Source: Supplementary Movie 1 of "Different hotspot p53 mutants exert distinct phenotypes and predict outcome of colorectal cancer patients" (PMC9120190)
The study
The authors compare two common p53 missense mutations, R273H and R175H, in human colorectal cancer cells. SW480 cells normally carry mutant p53 (R273H and P309S); the authors removed it by CRISPR/Cas9 knockout, then put back one mutant or the other, and compared gene expression and cell behaviour.

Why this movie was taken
It shows the SW480 p53 knockout cells with no mutant put back, the reference for two companion movies of cells carrying R175H or R273H. Cells were plated in plastic-bottom 6-well dishes and filmed by transmitted light with oblique contrast; there is no fluorescent marker, and the grey relief shading is optical. Single panel. The methods give one image per hour for 24 h; the file has more frames than that, many of them repeats. The printed clock runs from 0 to 1 day. Scale bar 50 µm. Red arrows were added by the authors to point out particular cells. From such films the authors measured cell shape as aspect ratio (long axis over short axis).

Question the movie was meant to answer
What do the shapes of p53 knockout cells do over 24 h in the dish, and do all cells behave alike?

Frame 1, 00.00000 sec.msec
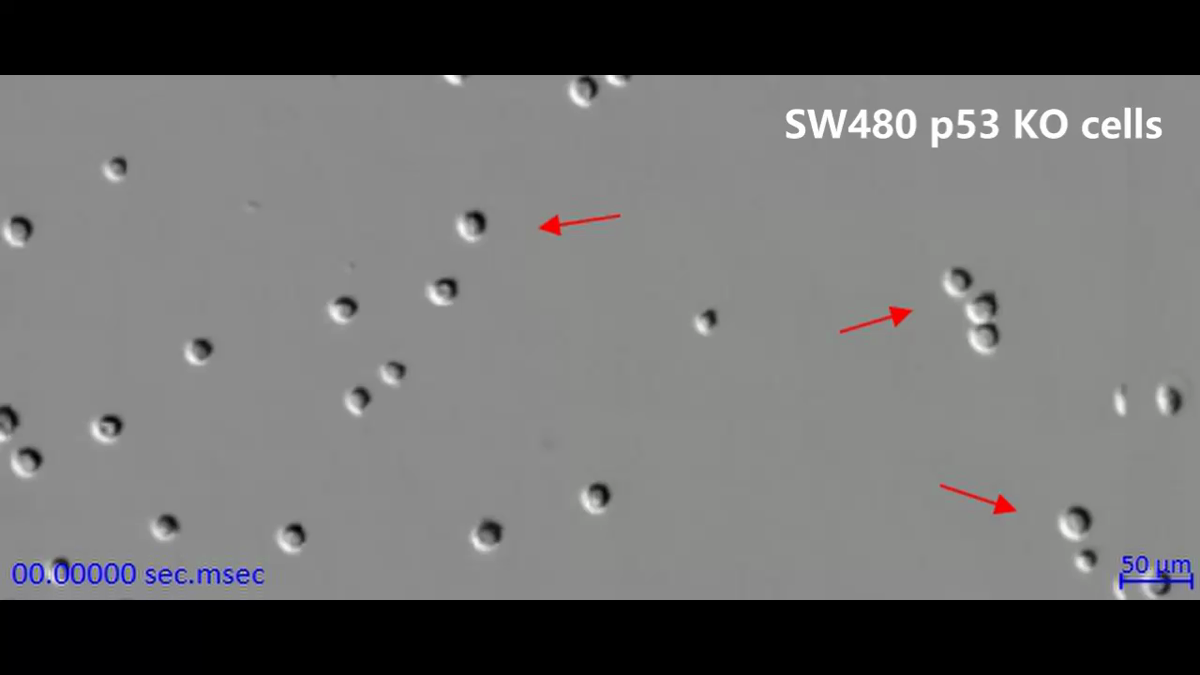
SW480 cells are colorectal carcinoma cells that need to grip a surface before they can take on a shape. When suspended cells settle, integrins bind matrix proteins, mostly adsorbed from serum on a plastic dish. Actin polymerisation then pushes the membrane outward, while myosin tension, microtubules and cell-cell adhesion decide whether the cell ends up flat and round, polygonal or drawn out into a spindle. p53 is a nuclear transcription factor, so any effect it has on shape would most likely come indirectly, through the genes it controls. In these cells the mutant protein has been removed, and SW480 has no wild-type p53 to fall back on; the movie therefore asks what shapes the cells reach with neither, as the baseline for R175H and R273H.

At time zero the cells have not spread. Nearly all are compact spheres about 16–24 µm across, with steep relief at their edges and no visible lamella or protrusion, so their aspect ratio is close to 1. This fits cells recently plated and held round by cortical tension; mitotic rounding would not affect almost every cell at once. Most sit alone, but one marked group has three cells close together or touching, which could be chance settling, incomplete dissociation or early adhesion. The differences in size may reflect cell-cycle stage, or some dying cells.

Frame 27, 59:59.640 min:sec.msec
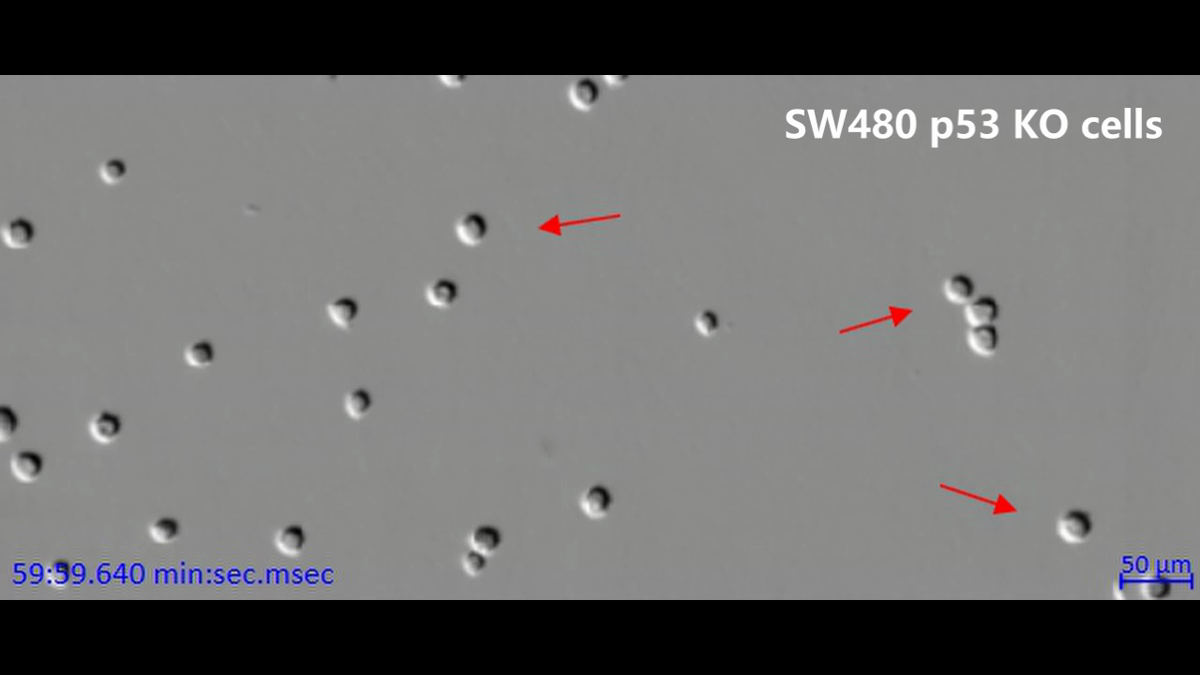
Attachment is ahead of spreading: after an hour, most p53 knockout cells are held in place but have not flattened. They keep nearly the same relative positions, apart from a small shift shared by the whole field, and nearly all stay round with no visible lamella. Early integrin contacts probably anchor them, while cortical actomyosin tension still outweighs outward actin growth, or any protrusions lie hidden beneath the cell body. One cell, below and to the left of the upper marked cell, already has a flattened side ending in two faint corners, so a first local grip can form within an hour.

Not all cells are held. Two small round cells leave their places, one of them beside the lower marked cell, and another small cell appears next to a formerly single cell. That neighbour has not shrunk, so drifting in is more likely than division. These loose cells may be dying or merely slow to attach. Two narrow objects near the right edge also vanish, so they were probably floating cells distorted during imaging, not early spindles. The marked trio stays together, its upper cell slightly closer, which suggests anchorage but does not prove cadherin adhesion.

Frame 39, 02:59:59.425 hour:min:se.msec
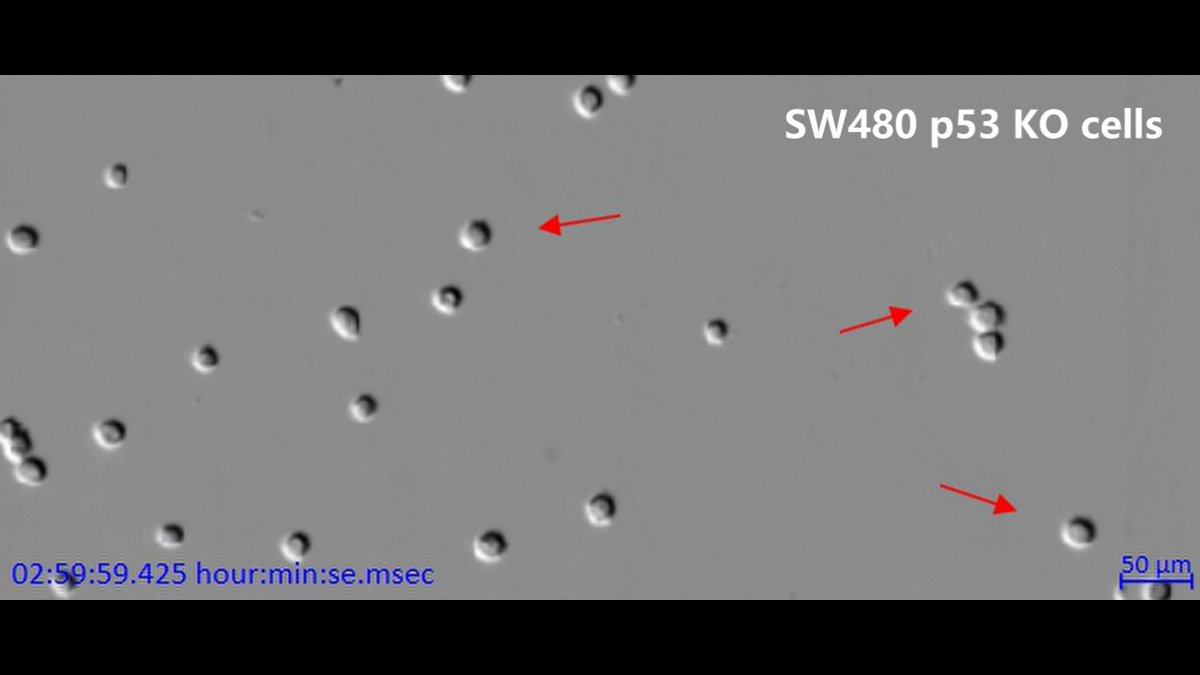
Symmetry breaking deepens in a single p53 knockout cell, while most of the population still sits anchored and round. The cell below and to the left of the upper marked cell, faintly cornered an hour earlier, draws into a teardrop by two hours and keeps its point at three. Its tip probably marks local adhesion and actin-driven protrusion, with cortical tension still rounding the rest. Most others, including both marked single cells, show no clear lamella, so cells differ in when they start spreading, perhaps through differences in adhesion, cell-cycle stage or recovery from detachment.

At the left edge, one round cell is replaced within an hour by two smaller, touching bodies that persist. Division would fit, but the cell was cut off by the field edge, so an arriving neighbour remains possible. The small cell that joined a single cell earlier has gone by two hours, supporting drift over division there. The marked trio stays together, still without visible spreading.

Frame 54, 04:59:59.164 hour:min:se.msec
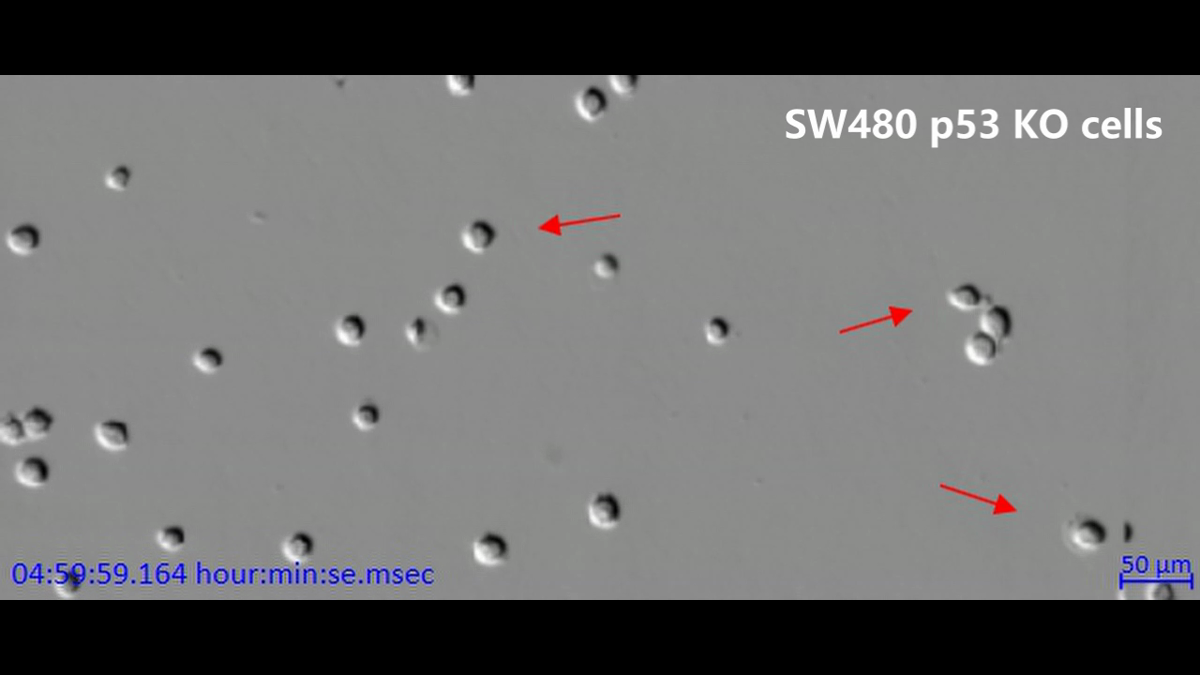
The p53 knockout cells begin to break symmetry one at a time, and the first changes are reversible. The earlier teardrop cell shortens its point by four hours and is round at five, having shifted slightly toward where the tip lay. That adhesion probably failed or its tip was drawn in by actomyosin contraction, so its elongation was not a commitment to a spindle. Meanwhile, a cell near the left edge becomes angular by four hours and keeps its corner at five, suggesting new local anchorage.

In the marked trio, a small bleb or fragment appears at the upper junction by four hours. By five the group has rearranged without dispersing: its upper cell lengthens and its lower two shift sideways, opening a gap around that fragment. The lower marked cell gains a faint outer rim, perhaps its first lamella. The left-edge pair separates, then touches again; its origin stays unresolved.

Two faint bodies arrive by four hours and relocate by five, more like loose or dying cells than crawling ones. Most cells remain round.

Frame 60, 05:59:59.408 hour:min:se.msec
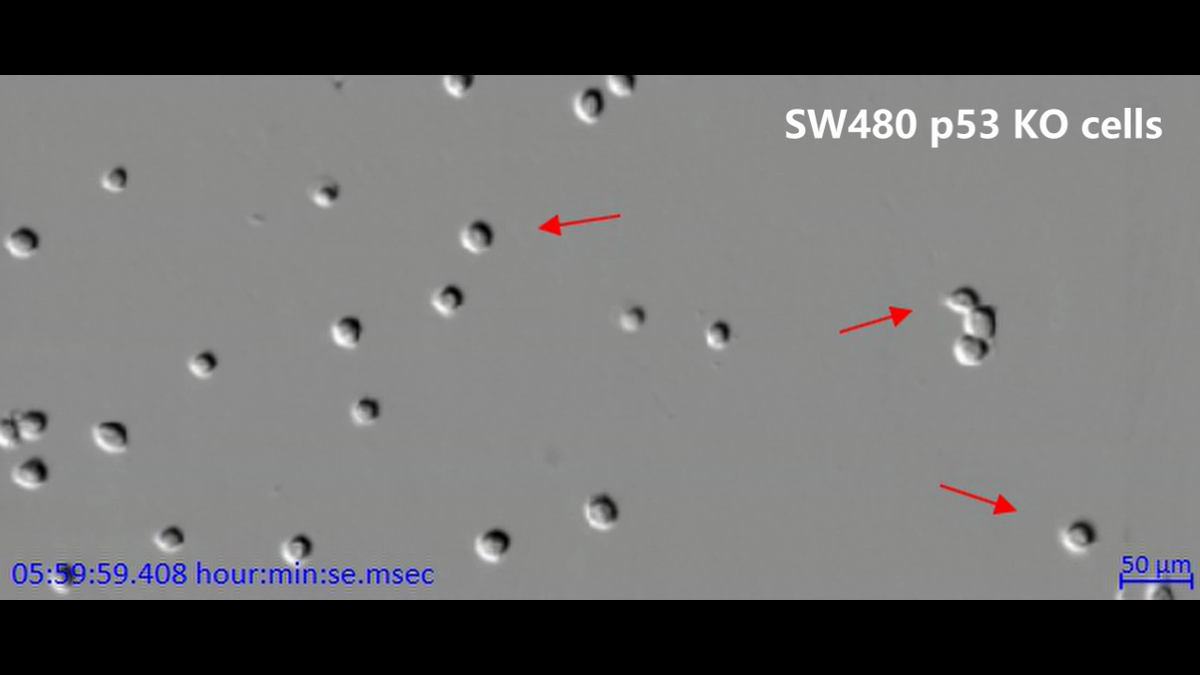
Cell-cell contact now appears to shape the p53 knockout cells in the marked trio, while isolated cells remain mostly round. The middle and lower cells move several micrometres toward their upper neighbour, closing the gap where the small bleb or fragment had been, and the middle cell's outer side becomes straighter and more angular. The upper cell keeps a pointed end facing away from the group. Growing contact between neighbours, probably supported by cadherins, together with local grip on the dish could produce both shapes; the film cannot separate adhesion from cells simply being pulled together.

The lower marked cell has lost its faint rim and is compactly round. The rim was probably a thin lamella that was drawn back within an hour, so this cell has tried the dish without yet holding it. The angular cell near the left edge keeps its form. Elsewhere, faint small bodies disappear or turn up in new places, consistent with drifting, unattached cells.

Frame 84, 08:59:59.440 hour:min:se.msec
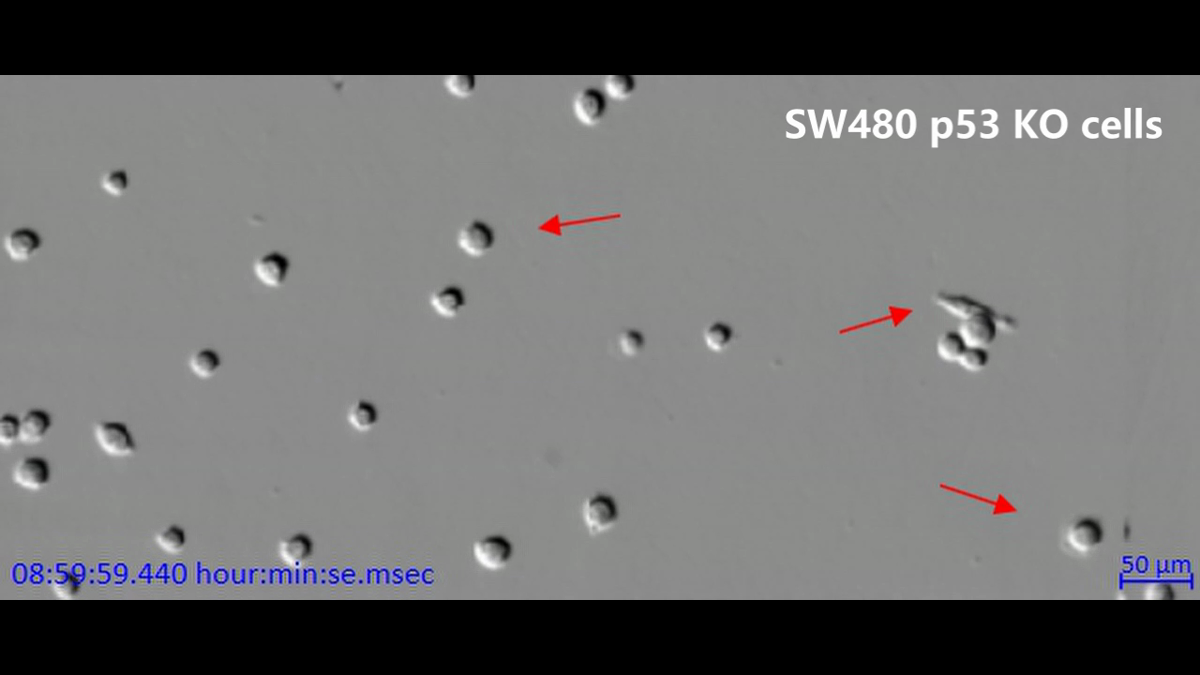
Within the marked trio, one p53 knockout cell spreads while another rounds up. The upper cell extends at seven hours and by eight is a thin process-bearing spindle about 55 µm long, still present at nine. Actin-driven protrusion anchored at both ends probably pulls it out; contact with the middle cell may guide it, though the overlap leaves the ownership of the far tip uncertain. The middle cell does the opposite: angular and pointed at seven hours, it is a sphere about 23 µm across at nine, as expected if it is rounding for mitosis.

The lower trio cell stays round through eight hours, then gives way to two smaller, touching round bodies at nine. Division is the best reading, and a cell can evidently divide here without first flattening visibly, although no chromosomes are seen.

The lower marked cell regains a faint rim at seven hours, broader at eight and nine, so its lamella returns while its body stays tall. The upper marked cell remains round, and the angular left-edge cell lengthens modestly. The cell that formed the early teardrop disappears from its place at nine, and one of similar size appears about 65 µm away. Detachment and resettling would explain that better than crawling, so its early point did not secure it.

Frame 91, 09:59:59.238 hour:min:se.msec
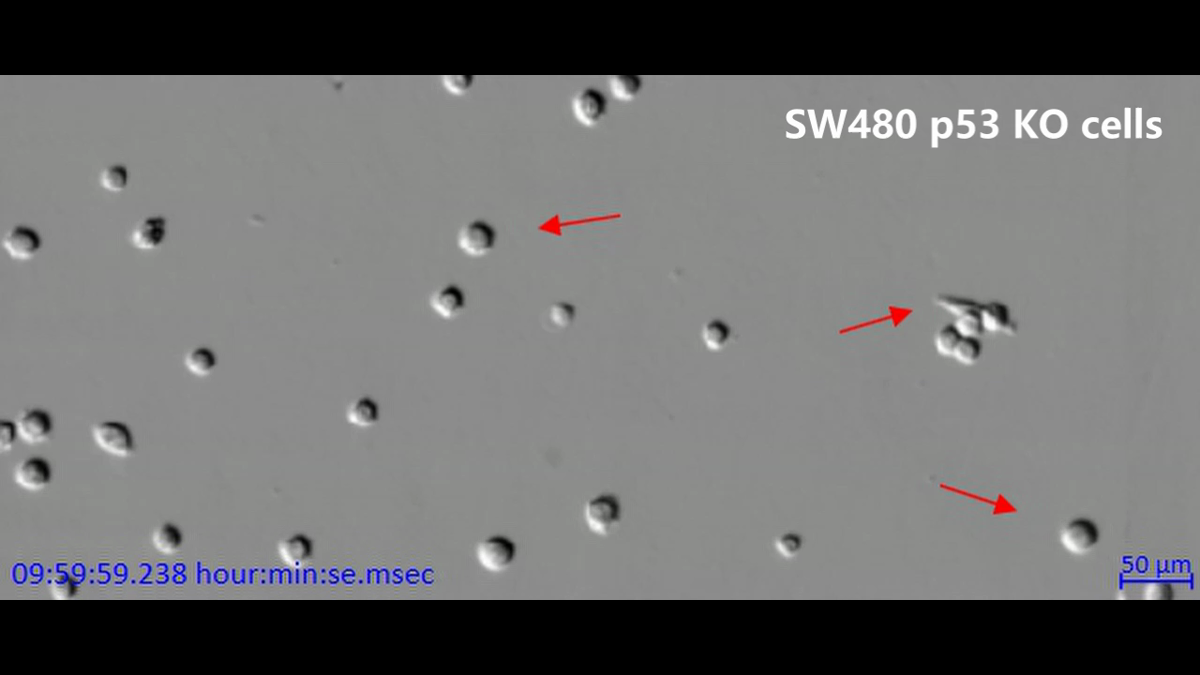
A second division follows in the marked cluster at ten hours: the large round middle cell is replaced by two smaller bodies, each about 18 µm across, one beside the spindle and one lying on it. Division of the cell that had just rounded up is the best reading; the overlap makes the denser body look like part of the spindle, whose two thin ends keep their places. Below it, the earlier two bodies stay paired and round, with neither daughter visibly spreading yet.

The lower marked cell loses the rim it had an hour ago and becomes a smooth, round body. It has drawn back its lamella, perhaps to enter mitosis, although failed grip would look the same so far.

The cell that resettled to the left of the upper marked cell vanishes, and a lumpy body of similar size appears about 85 µm away. It is probably the same cell, drifting and blebbing as in apoptosis, although a different dying cell could have arrived; contact with the dish is clearly still reversible. The left-edge angular cell keeps its lens shape, and the upper marked cell remains round.

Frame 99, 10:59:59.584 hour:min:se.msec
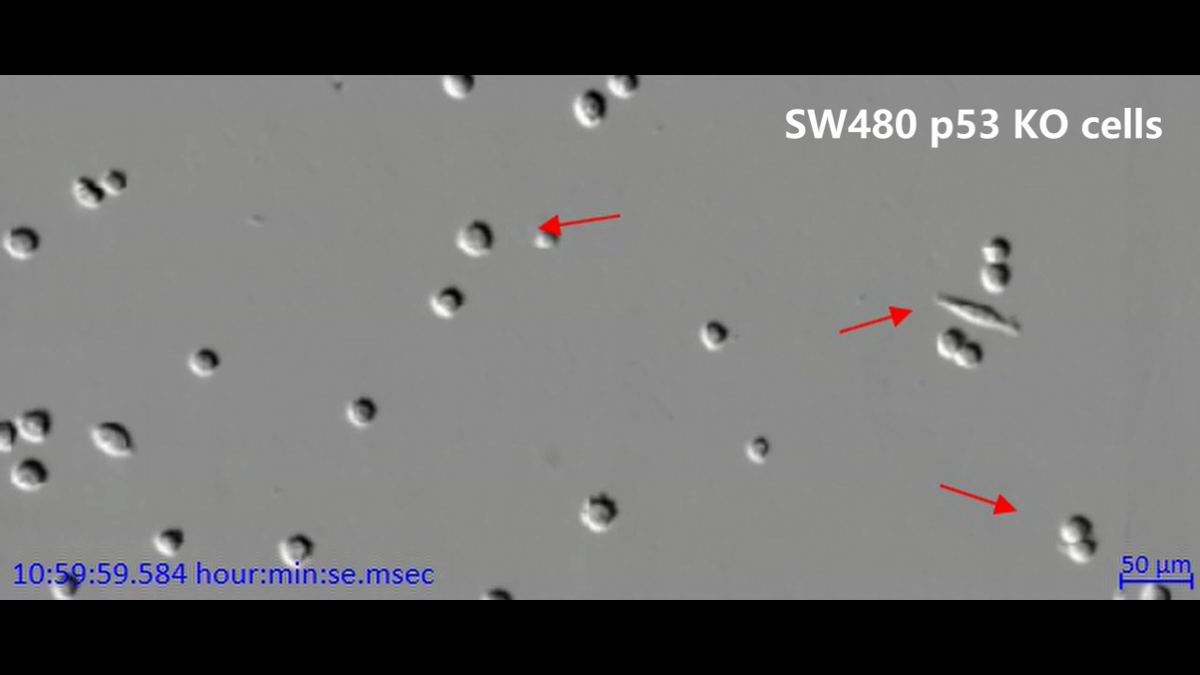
The p53 knockout population is now doing two things at once: one cell holds a stable spindle while others divide still round. With its neighbours gone, the spindle proves to be a single cell about 55 µm long, presumably anchored at both ends and several times longer than wide. The two bodies that flanked it an hour ago are probably the round pair now above it, the middle cell's daughters having moved about 40 µm together while weakly attached. The spindle outlasts their departure, so that contact is not needed to maintain it.

The lower marked cell becomes two smaller, touching bodies, best read as division. It had shown a rim until nine hours and was smooth at ten, so it probably gave up its first lamella to round up for mitosis. Near the bottom edge, another large, smooth round cell leaves its place; mitosis may have loosened it, since in HeLa cells mitotic integrins cannot reinforce their grip on matrix (PMC10104879), though ordinary detachment would look the same.

The small body now beside the upper marked cell probably drifted in, because that cell has not shrunk. The lumpy body has moved against an upper-left cell, while the left-edge lens-shaped cell persists.

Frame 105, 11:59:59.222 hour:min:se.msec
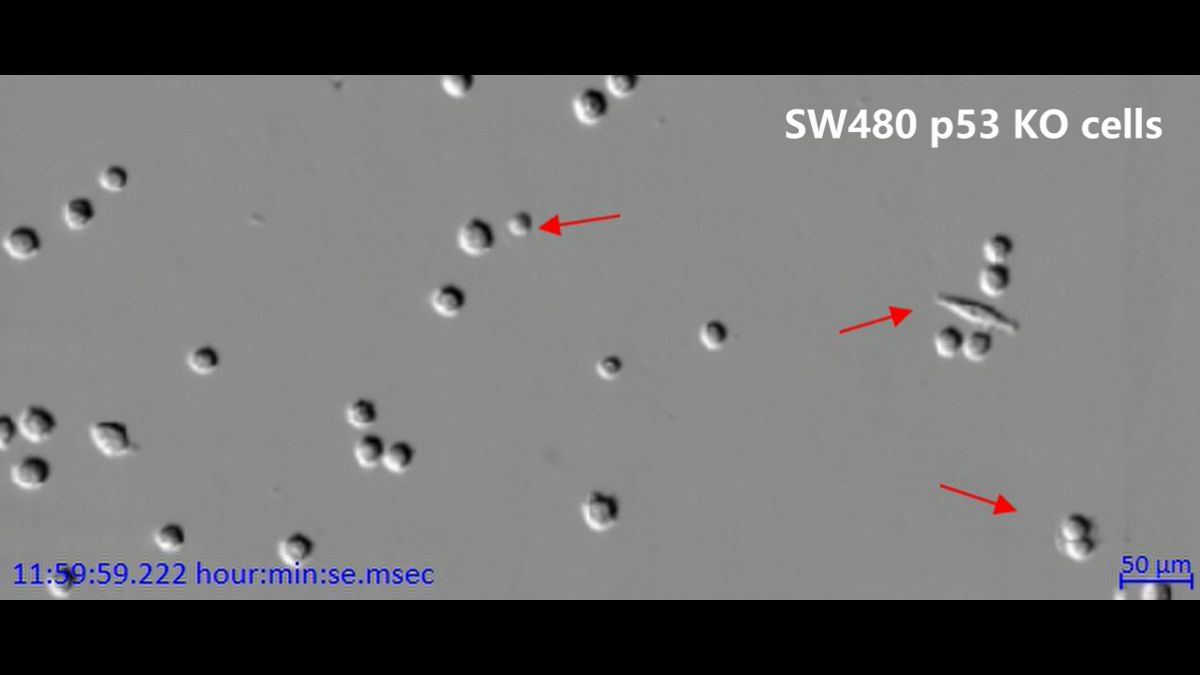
The p53 knockout population keeps dividing into firmly held and loosely held cells, and new grip is appearing only locally. The lens-shaped left-edge cell becomes more angular and lengthens the thin point at its lower right tip, probably by actin protrusion from an adhesion there. The spindle keeps its length and tapered ends, as expected for a cell pulling against stable anchors at both ends.

The two bodies below the spindle, probable daughters, move from overlapping to side by side; both are still round, the nearer one slightly angular toward the spindle. The lower marked pair stays together and shows a faint fringe around its contact, possibly first lamellae, though its parent's earlier rims did not last.

In the upper left, the lumpy body that had touched a round cell moves off, leaving about 33 µm between their centres, which fits a loose, perhaps dying cell and shows that contact alone did not hold it. Two touching round bodies appear below a single cell that has not shrunk, so they drifted in together. They may be daughters of the large smooth cell that left the bottom edge an hour earlier, but the film does not follow it. The small body near the upper marked cell also shifts closer, supporting drift. Most cells remain round at twelve hours.

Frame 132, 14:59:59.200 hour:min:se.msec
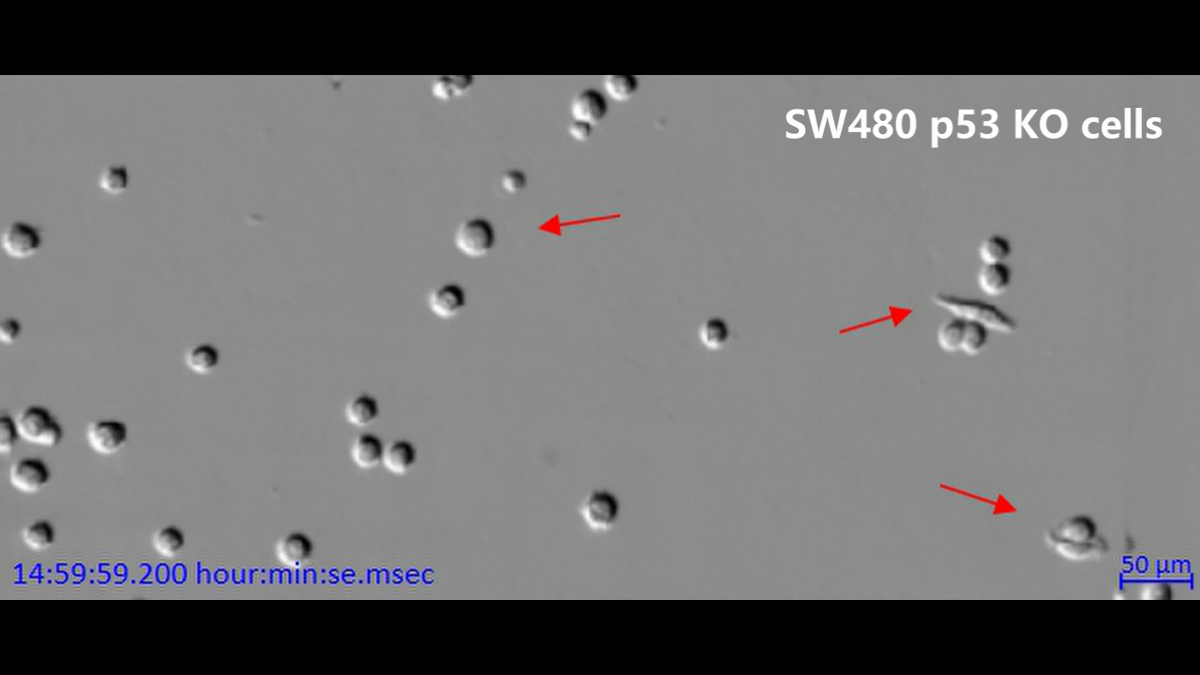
The lower marked pair becomes the second place where p53 knockout cells truly spread, and its probable daughters do so unequally. The fringe seen at twelve hours broadens into a thin skirt over the next two hours. By fifteen hours a flattened, two-pointed body about 40 µm across lies partly beneath a still-round one. One daughter has probably built lamellae anchored at two ends while its sister stays rounded, so a shared origin does not impose a shared shape, though the overlap hides their boundary.

The spindle persists. Of the pair below it, the nearer cell narrows to an oval pressed toward the spindle at thirteen and fourteen hours, then is rounder again at fifteen as the two draw together. The left-edge lens-shaped cell loses its process by thirteen hours and is rounder at fifteen, so its point was another reversible grip.

The lumpy upper-left body moves beside a left-edge cell, shrunken, and the small body near the upper marked cell keeps relocating without crawling shapes, supporting drift. The pair that arrived by twelve hours now stays put, so it has probably attached. Most cells remain round, but the isolated ones are about 10–25% wider than at plating, while the loose small bodies are not, so attached cells are probably growing without spreading.

